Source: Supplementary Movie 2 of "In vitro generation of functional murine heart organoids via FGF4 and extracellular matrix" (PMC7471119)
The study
The authors make embryoid bodies from 1000-5000 mouse embryonic stem cells each, let them form for 4 days, then place them on a laminin-entactin gel in serum-free medium with FGF4. They follow shape and activity over about two weeks and ask how far such cultures resemble the developing mouse heart.

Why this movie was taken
It documents a live culture early on, at day 3 on the gel. The authors call the specimen a cardiac crescent-like structure; no label marks its parts in the frames. It is a single transmitted-light view with no fluorescent marker; the greenish tint is not a signal. The cells are presumably wild type (C57BL/6 or a C57BL/6 x JF1 hybrid), but the line is not stated for this movie. No drug treatment is mentioned. There is no printed clock or scale bar, and the frame interval and playback speed are not given.

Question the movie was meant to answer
Does any part of the culture move at this stage, and if so, where and with what pattern over time?

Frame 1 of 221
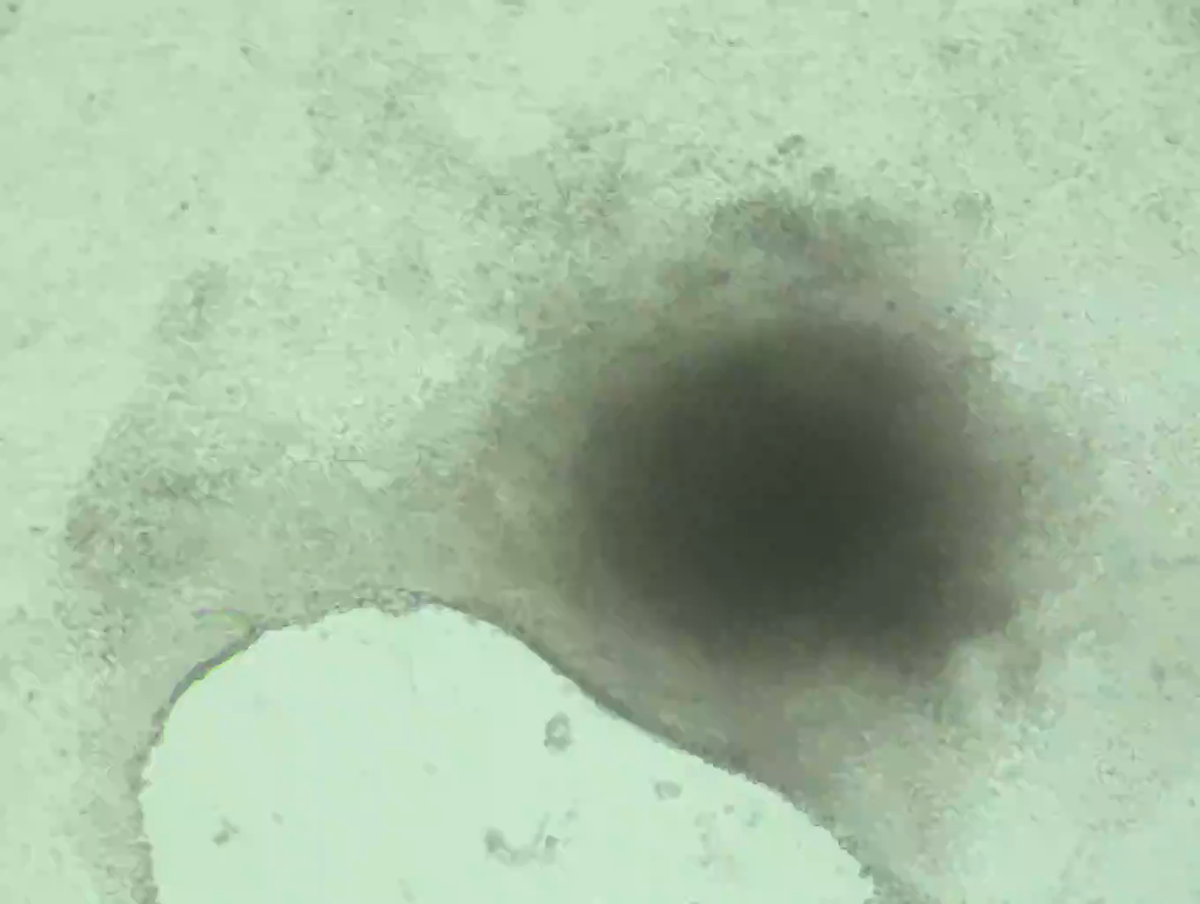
The embryoid body has attached to the laminin-entactin gel and spread, leaving a thick core of packed cells surrounded by a thinner outgrowth. No label separates the cell types, so the contrast here reports mainly thickness: the core is opaque because light must cross many cell layers, while the surrounding sheet is granular and translucent. Beside the core, the sheet borders a clear, apparently cell-free gap along a smooth, curved margin, which probably means the edge cells are joined and under tension, though the gel's own edge could also shape it.

In the mouse embryo, cardiac progenitors form a crescent, and its differentiating cells begin to beat around embryonic day 8, before a mature heart tube exists. Calcium entering through L-type channels and the sodium-calcium exchanger helps start those early transients; calcium then drives actin-myosin sarcomeres, and gap junctions spread excitation so neighbours shorten together. FGF4 and laminin are meant to favour such mesodermal and cardiac development here.

The movie asks whether any region has reached that functional step by day 3. Rhythmic, local shortening with recoil would point to cardiomyocytes; slow one-way displacement would fit migration or drift better. This single frame establishes the resting layout only, and cannot show whether or where the tissue contracts.

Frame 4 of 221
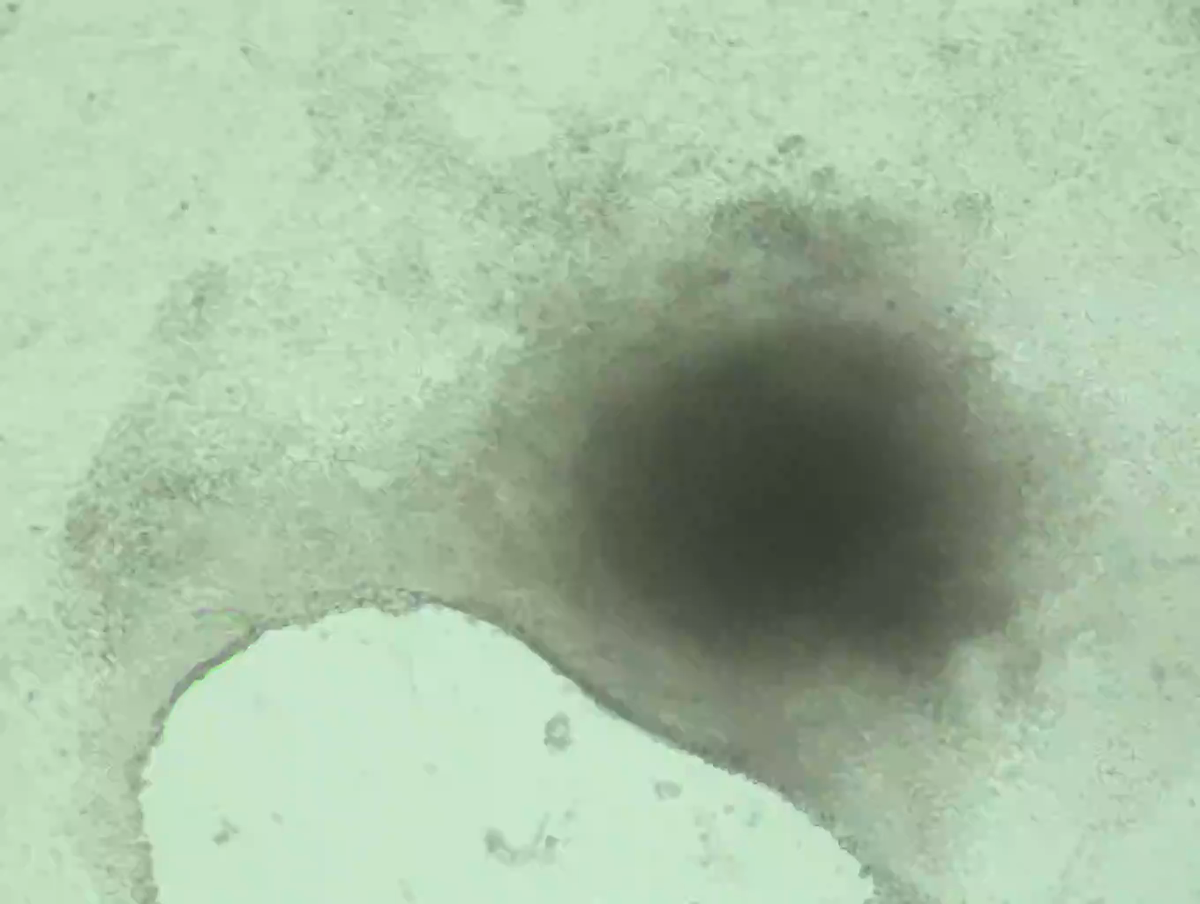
The culture shows no change of position here, but these frames hardly test it. They are so nearly identical, down to the video blocks, that they probably repeat one image. The slight change of texture in the granular band of outgrowth farthest from the core comes without any displacement and is best read as video coding.

A repeated image cannot show whether the tissue is non-contractile or simply between beats, when early cardiomyocytes relax as calcium is pumped back into the sarcoplasmic reticulum or out of the cell. One detail deserves watching: the sheet's margin carries a faint colour fringe on the stretch farther from the core, while the margin beside the core is clean. A fringe on one stretch only could mean that this tissue moved while the colour channels of the image were being recorded, though coding this coarse could also produce it. If that stretch later shortens and recoils while its surroundings stay fixed, stage drift would be an unlikely explanation.

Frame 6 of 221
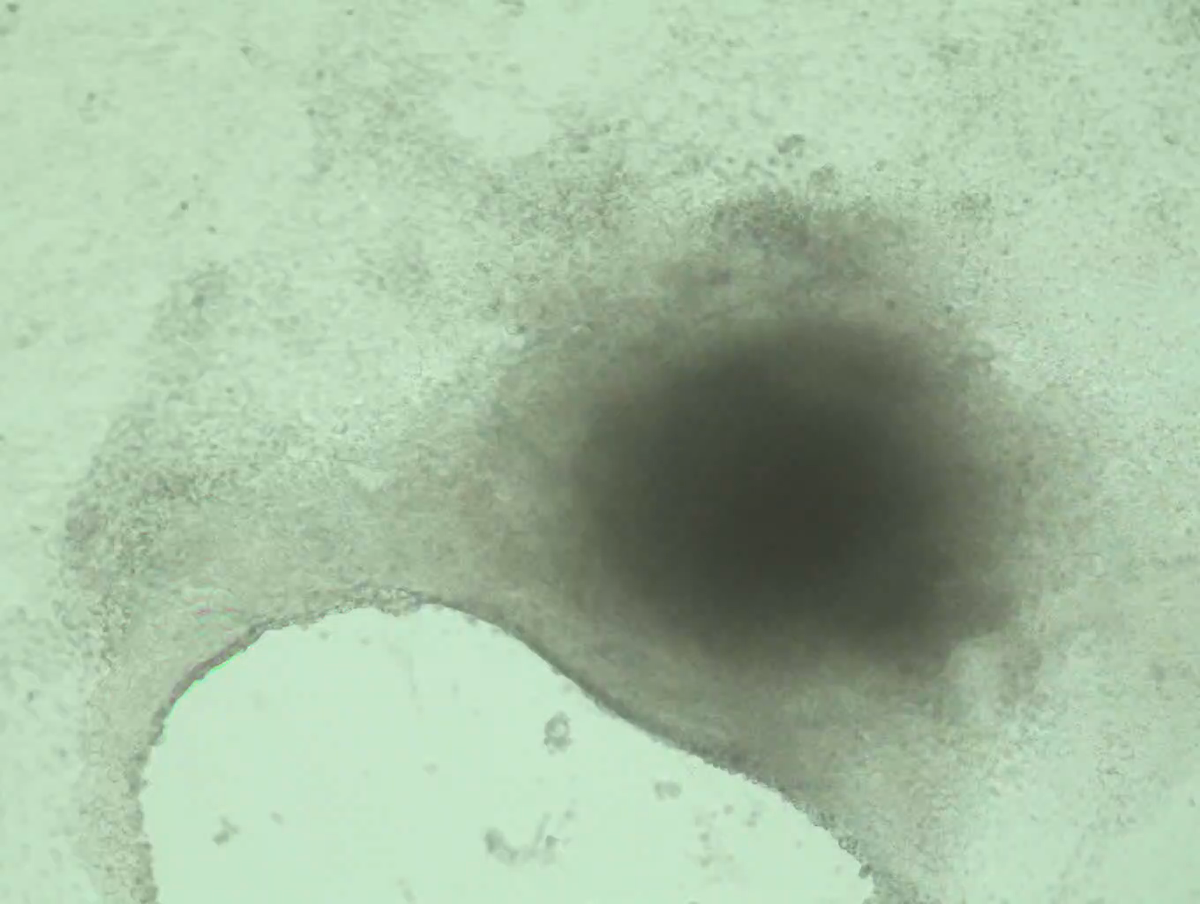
The culture keeps its position: the core's outline, the notch in its edge, the outgrowth and the margin along the gap all stay in place. The outgrowth turns more finely granular and the core's tone shifts in a single step without displacement, which is best read as a refresh of the compressed video, not a cell response. The picture beneath is probably still the same one, so the absence of contraction here is not yet evidence that the cells are quiescent.

The one sign of possible activity is local. With the sharper picture, the colour fringe on the margin's far stretch is clear and is shared by fine lines in the adjoining sheet, while the margin beside the core has none. Lens colour error should not spare one sharp edge and mark another of the same tissue, so the far stretch may have been moving while the channels were recorded one after another, as a small beating patch would. The tissue's own shortening and recoil have still to be seen.

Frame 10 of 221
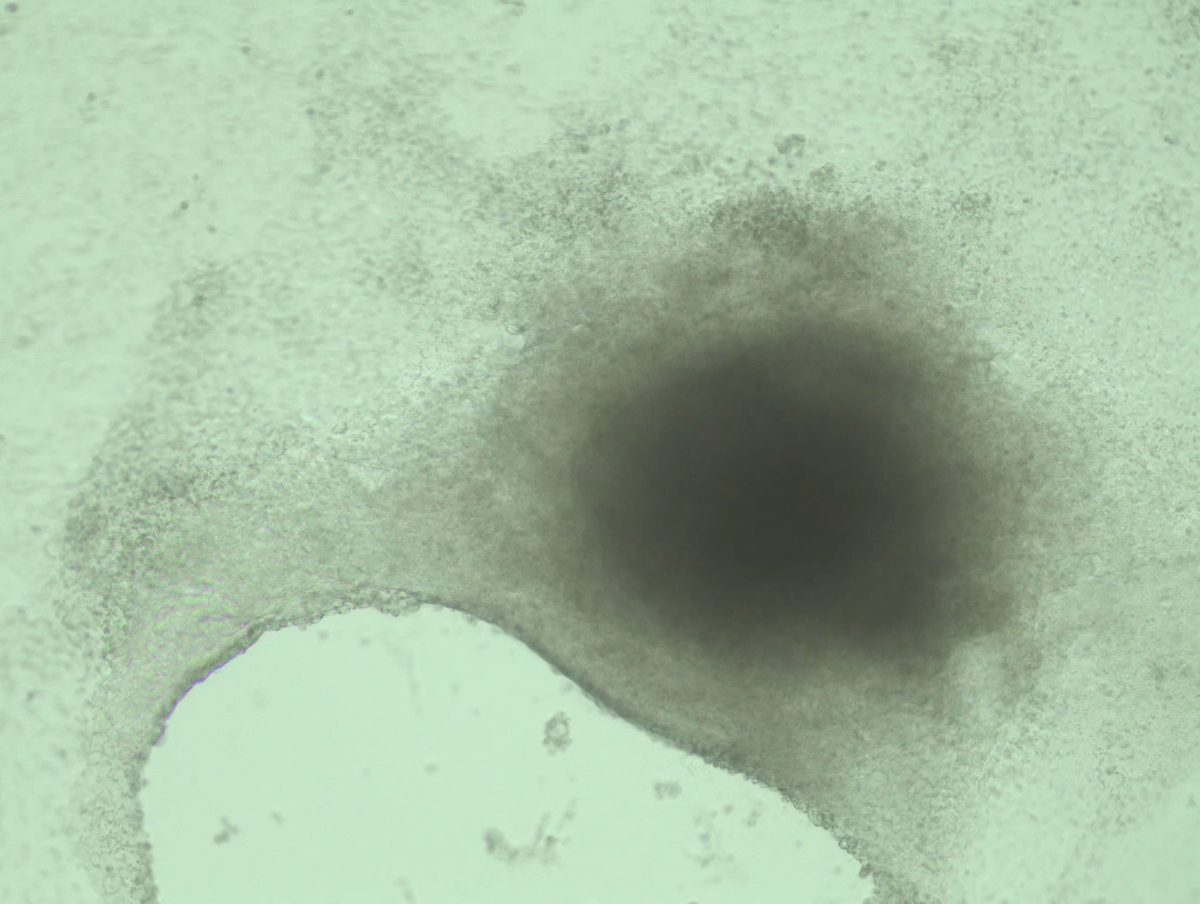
The sheet along the far stretch of the gap margin contracts. Between frames 8 and 9 this stretch steps 2-3 pixels into the gap, and tissue over an area about as wide as the core moves with it: the adjoining sheet is drawn toward the margin, and the crest of the margin, nearer the core, slides about a pixel toward the far stretch. Displacements that converge on one place point to shortening there. The core, the margin beside it and the remaining outgrowth move by only a few tenths of a pixel, so neither stage drift nor a pull from the core explains it.

A few coupled cardiomyocytes firing together would produce this, calcium-driven sarcomeres shortening in step and loading the passive cells around them. A non-cardiac contraction is not excluded by one event. The colour fringe on the same stretch supports real motion, with channels probably recorded at slightly different moments. The displaced position is held to frame 10, probably because the same image is repeated. Recoil has not been seen, and no rhythm can be judged yet.

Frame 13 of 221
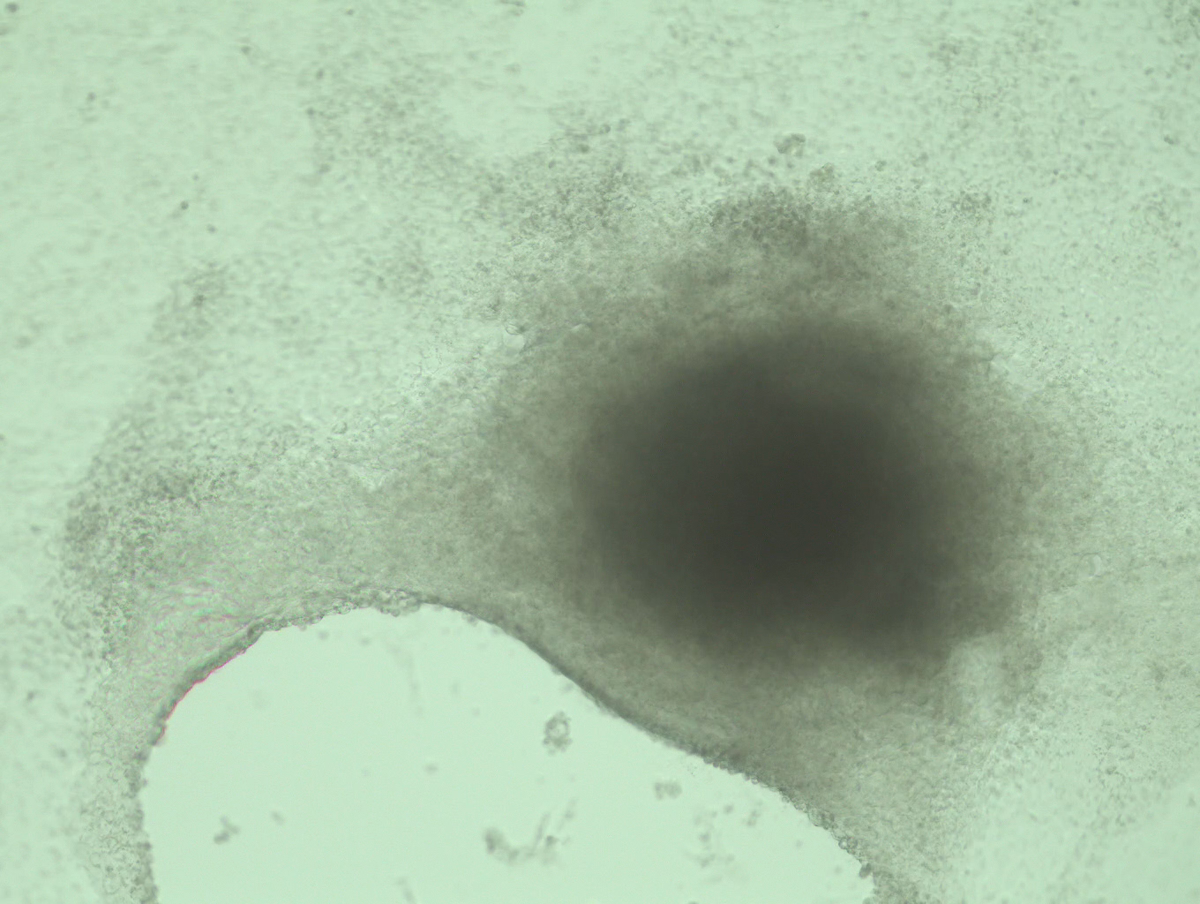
The far stretch of the margin keeps the advanced position it reached at frame 9, with the adjoining sheet still drawn toward it and the crest still pulled along. No further shortening or relaxation takes place over these frames. The fringe along the edge changes tint, but the tissue under it does not move, so that change is late colour updating in the video, not a stage of the contraction.

The hold says little about the contraction itself. A cardiomyocyte does keep its tension while cytosolic calcium stays high, but these frames most likely repeat one image, so the length of the shortened state cannot be read from them. The core, the margin beside it and the debris in the gap stay in place, which again argues against stage drift or refocusing. To count as a beat the displaced tissue must still recoil to its earlier position; a tear or a one-way retraction of the sheet would leave it displaced.

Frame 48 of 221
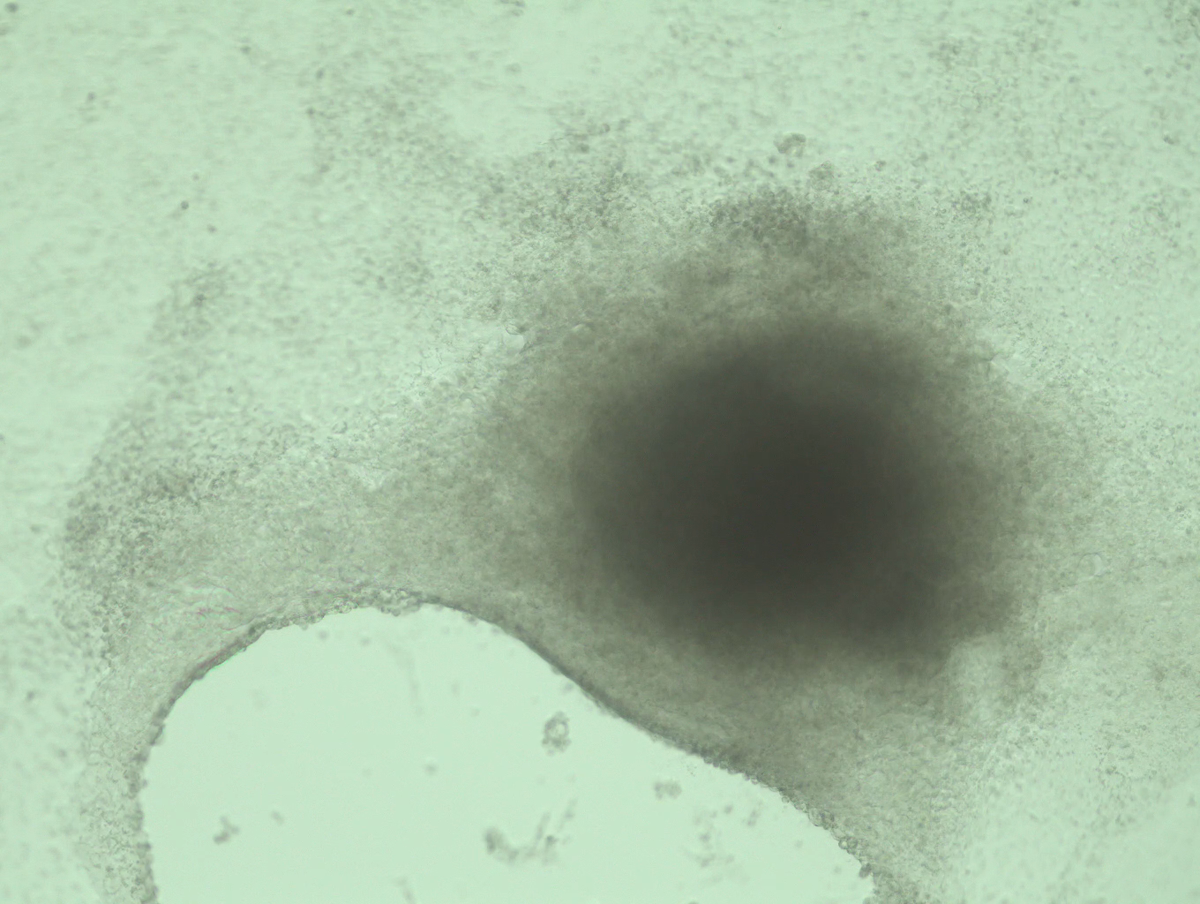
The far patch relaxes and then contracts again, which makes a beat the best reading. At frame 15 the margin recoils fully to its resting line, as expected when calcium is cleared and the stretched sheet springs back. A weaker advance, about a pixel, occupies frames 21-26 and is also reversed. The picture renews only about every six frames, so these are sparse samples and a whole beat could pass unseen.

The crest takes part at another moment. In frames 27-32 and 39-44 the far stretch is almost at rest, yet the crest shifts up to half a pixel toward the gap with nearby sheet converging on it, so shortening may pass along the margin.

The fringe at frames 47-48 appears while the margin itself is at rest; one colour channel probably caught a contraction that the others missed, which would explain its reversed tints. On the opposite side of the core, a small area of outgrowth converges by half a pixel or more at 21-26 and again at 45-48. This may be a second contractile focus, though the movement is slight.

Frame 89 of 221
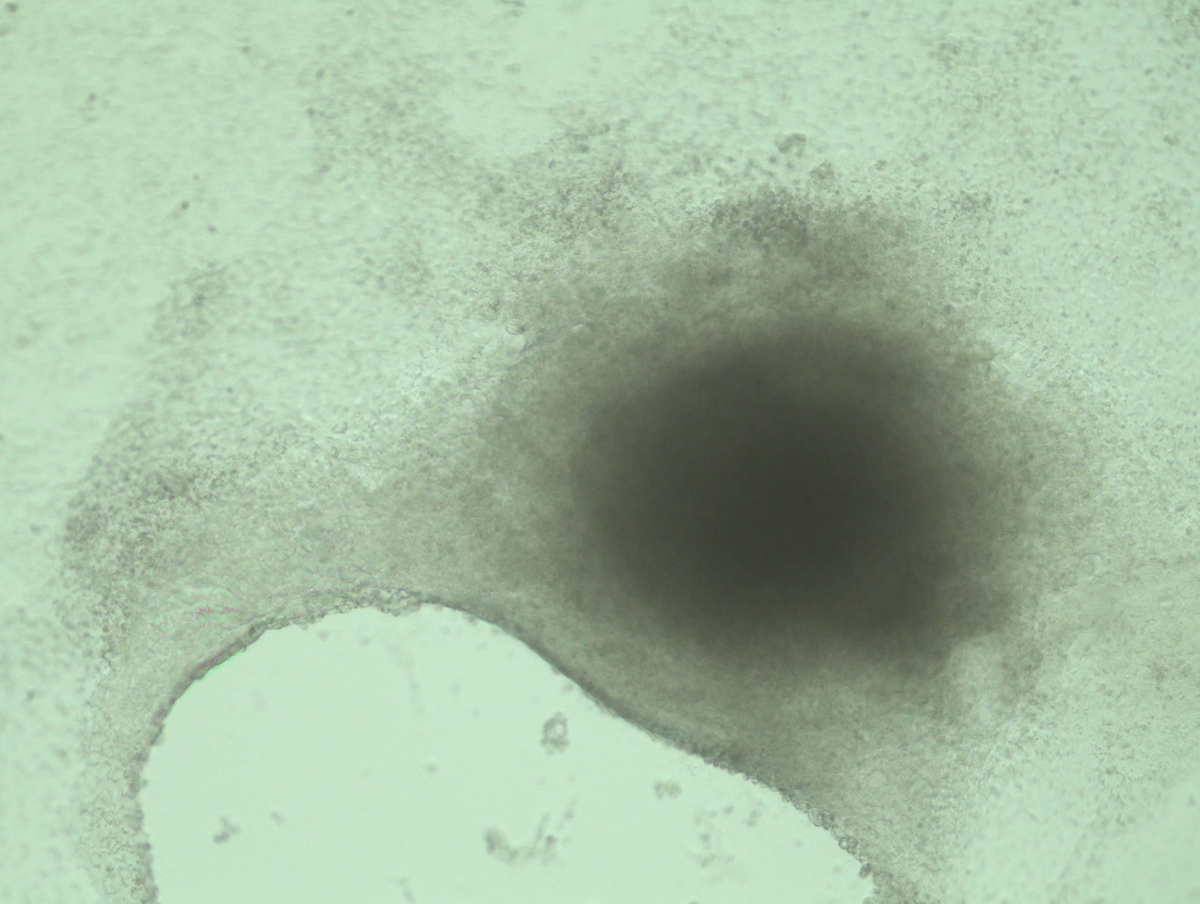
The far patch beats at least twice more, at frames 51-56 and 63-68, and recoils completely after each. Each time the margin advances about 2 pixels into the gap and the adjoining sheet converges on it, so the same cells are probably firing together rather than the sheet migrating. At frame 89 the margin is at rest; the fringe there is again a colour channel recorded at another moment of the beat.

Around 81-86 the crest moves about half a pixel toward the gap and nearby sheet converges on it, while the far stretch is close to rest. Excitation could be passing between coupled cells along the margin, or the crest could be rebounding; these frames do not give a direction.

Other parts of the outgrowth also move. On the opposite side of the core a small focus, separate from the one at frames 21-26 and 45-48, draws tissue in weakly at 69-74 and more strongly at 87-89. The border between core and outgrowth shifts about half a pixel at 75-86. These movements do not coincide with the far patch's beats, so the foci may be electrically separate. The core and resting margin keep their form. With sparse images and no frame interval, the rate is not established.

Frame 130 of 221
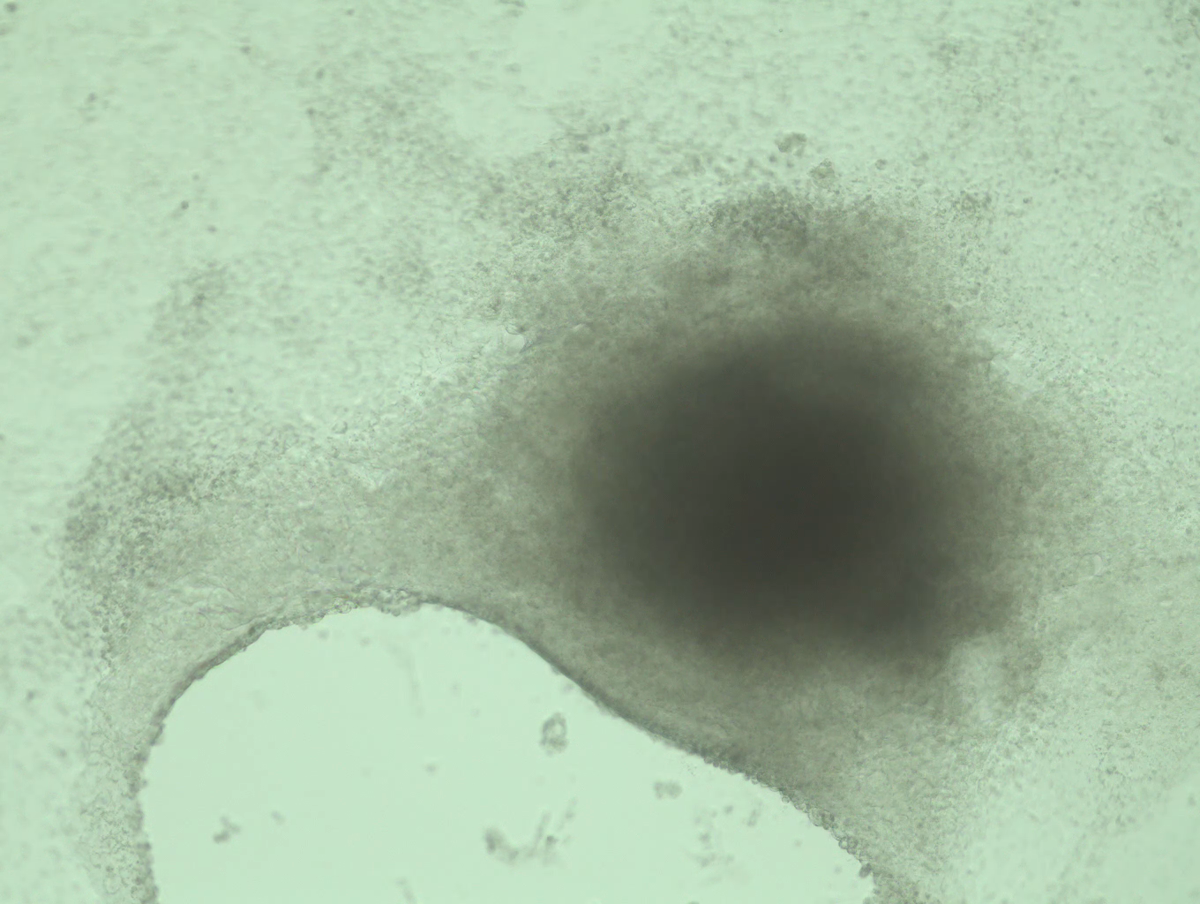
The far patch goes on beating and recovers fully each time. It contracts at frames 93-98 and 105-110, advancing about 2 pixels, and matches the pair at 51-56 and 63-68 after 42 frames. With one new image about every six frames, a steady beat of roughly 2.3 images would give such pairs, so the long quiet spells are probably gaps in sampling, not pauses in firing.

The crest shifts toward the gap at 123-128, 42 frames after its shift at 81-86, so its movement belongs to the same cycle at a different phase. Shortening may therefore travel along the margin, although sparse samples cannot say which end leads.

Across the core, the two small foci in the outgrowth contract on different images, one at 99-104 and the other at 117-122. That makes separate, weakly coupled groups of cells likely. In mouse embryos, too, beating starts in discrete foci of the cardiac crescent, though those generally share one rate (PMC5059139).

This culture is about seven days into differentiation, counting embryoid body formation. In other mouse stem cell cultures beating was first seen on day 7, together with sarcomere assembly (PMC5059139), so early cardiomyocyte beating is the likeliest cause.

